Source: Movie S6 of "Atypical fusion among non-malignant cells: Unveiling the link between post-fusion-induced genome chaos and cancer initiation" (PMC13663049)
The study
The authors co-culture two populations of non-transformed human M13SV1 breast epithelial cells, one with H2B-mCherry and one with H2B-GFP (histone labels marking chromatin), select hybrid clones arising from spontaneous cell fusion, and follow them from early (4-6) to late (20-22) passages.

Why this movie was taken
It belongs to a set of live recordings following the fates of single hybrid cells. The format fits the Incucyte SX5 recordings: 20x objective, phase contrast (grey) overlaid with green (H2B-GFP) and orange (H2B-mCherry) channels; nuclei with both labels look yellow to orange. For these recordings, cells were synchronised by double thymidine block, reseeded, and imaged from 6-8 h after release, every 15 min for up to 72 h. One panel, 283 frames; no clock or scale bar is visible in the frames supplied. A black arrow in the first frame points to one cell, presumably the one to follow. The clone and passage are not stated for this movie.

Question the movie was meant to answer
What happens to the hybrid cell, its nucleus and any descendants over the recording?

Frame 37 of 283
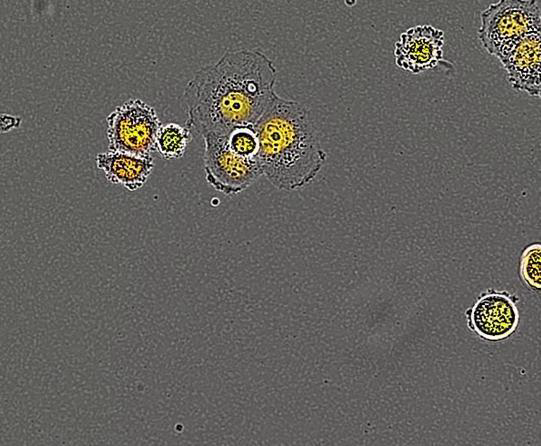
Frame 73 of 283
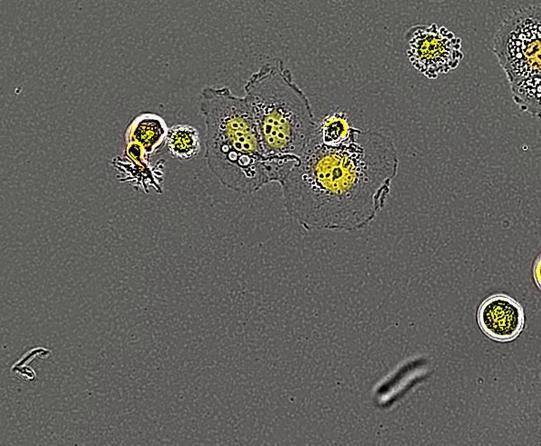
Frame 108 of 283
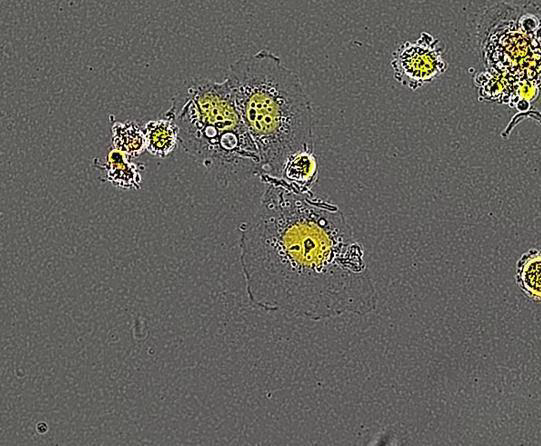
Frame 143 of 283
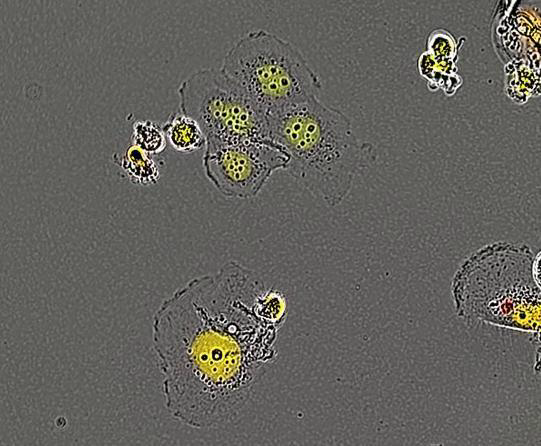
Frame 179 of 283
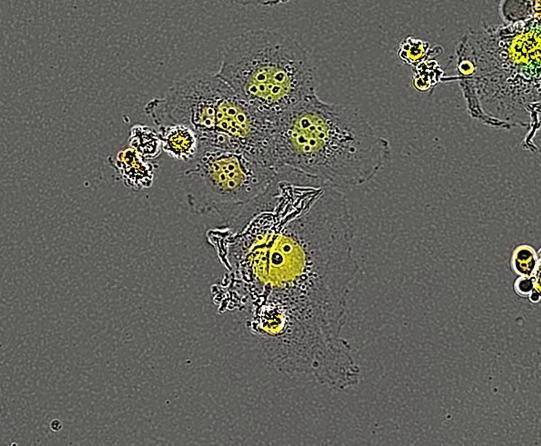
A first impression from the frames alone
A non-dividing hybrid nucleus grows several-fold while H2B signal does not visibly thin out. The nucleus grows through about 69 h of interphase with no rounding or division, yet its H2B signal remains strong. If intensity per area is really maintained, total tagged histone rises with area. Histone supply and deposition are normally tied to DNA replication, so this would favour endoreplication over simple flattening, though a transgene promoter can make excess soluble H2B. M13SV1 is, to my knowledge, an SV40 large-T line, which would weaken p53/RB arrest and make ordinary senescence a less obvious explanation; this should be confirmed. The cell stays motile and keeps adding small nucleoli.

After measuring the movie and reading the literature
One hybrid cell's nucleus swells without dividing
In 1 of 1 arrowed cells in this movie, a hybrid breast cell stopped dividing after one lopsided division and its nucleus grew about 3.5-fold in area with 2.5 to 2.8 times more displayed histone label, which fits the endocycle named in the movie's title, but the label turns out unable to show whether DNA was copied.

No test of DNA replication exists for this cell, and the proxy the reader proposed, total H2B label, turns out not to be one. In 2 of 2 dividing neighbour nuclei followed, label climbs almost linearly from the first hours after mitosis, well before any S-phase step could be picked out. Tagged histone is therefore being added continuously, as a constitutive promoter in some of these clones would allow. The neighbours' halving at division shows the readout sees label, not that label equals DNA.

What is seen is clear. The arrowed hybrid cell divides at frames 4-9 into unequal daughters (65k against 34k label at frame 17). The smaller dies near frame 57. The larger, one cell of one followed, never visibly divides again. Its nuclear area rises 3.5-fold over about 60 h.

The claim that H2B does not thin is only partly right. Green per area is level to about frame 205, then falls by a quarter; red falls throughout, to about two thirds. Total label rises 2.3-2.7-fold to frame 203, then stays flat while area grows another 30%. A neighbour holds its brightness in that period, so the thinning is not a field-wide fade (one reference).

Simple flattening cannot be the sole cause, because total displayed label rises. Between endocycling and arrested overgrowth the movie cannot decide. I give endocycling 0.55 and arrest with hypertrophy 0.40. For endocycling: the large final label, about nine neighbour equivalents, and weak p53/p73. For arrest: no steps, a slower fractional label gain (about 2% against 5% per hour), late dilution, and raised p21 in the hybrids. SV40 immortalisation of M13SV1 is confirmed, but with p21 high it does not make arrest unlikely.

Growth without a division seen repeats in S7 and in the right cell of S9, so in 3 of 3 such nuclei measured, in movies the authors themselves titled endocycle. S8 shows failed division instead. The late separation of size and label appears in 2 of the 3.

The finding is already in the source paper, which titles this movie 'Hybrid cell underwent endocycle and form a big nucleus'. The nearest independent work used FUCCI to show two replication rounds with a fourfold nuclear-area rise. What is left as new is kinetic detail from very few cells. EdU or live DNA content would settle the cause.

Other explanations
1. p21-type arrest with nuclear hypertrophy and continuing transgenic H2B production (at most one S phase): about 0.40, raised after a check. For: label accrues throughout the cycle in neighbours, so an arrested cell could accrue it too; smooth rise; late dilution; p21 protein and CDKN1A raised in hybrids, which weakens the reader's SV40 argument. Against: by the end about 9 neighbour-equivalents of label; similar cells are filed by the authors as endocycles.
2. Flattening of a fixed chromatin mass as sole cause: about 0.02. Integrated signal rises in both channels. It may contribute to early spreading and late area gain.
3. Display, focus or bleaching artefact: about 0.02 for growth. The late fade is not field-wide (1 reference), but local focus or thickness effects on the giant are not excluded.
4. Fusion or uptake of the dead sister: below 0.02. Its remnant stays outside and growth has no jump.

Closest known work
Nearest: PMC13663049 (source, opened): same cell, same endocycle claim. Left as new: only the kinetics (unequal start, late label plateau, label rising from the first hours after mitosis in neighbours).
PMC5177773 (opened in passages): paclitaxel-treated ovarian cancer cells; FUCCI shows two replication rounds without mitosis as a mononuclear nucleus grows from 152.0 to 609.6 um2. Same phenomenon with a real cell-cycle readout; differs in line, drug trigger, no fusion.
PMC9957731 (opened in passages): live H2B-mCherry tumour organoids with asymmetric mitosis and a daughter nucleus enlarging by endoreplication; tumour, 3D.
PMC13672370 (opened in passages): compares routes to genome doubling in RPE-1/HCT116; endoreplicated nuclei keep regular shape; not a test here.
PMC5541689 (opened in passages): M13SV1 made by SV40 immortalisation.
PMC12316910 (abstract only): G2 damage, mitotic bypass, arrest in tetraploid G1; supports the arrest rival.
PMC6123973 (abstract only): live DNA content by Hoechst, the missing test.

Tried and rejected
First segmentation merged the daughters before frame 33. Watershed split the giant nucleus at many later frames; that curve was discarded. Final trace uses solidity-gated frames. One tracking run returned nothing, another lost its targets; S7 was measured from hand-placed seeds. Fixed-box brightness references were contaminated after frame 200 and replaced by a segmented binucleate neighbour. Steps in label: none defensible. Using H2B label as a replication clock was rejected after neighbours showed label gain from early in the cycle. My first version treated neighbour doubling/halving as support for chromatin tracking; it supports only label tracking. S7's '200' scale bar unused, unit unclear.

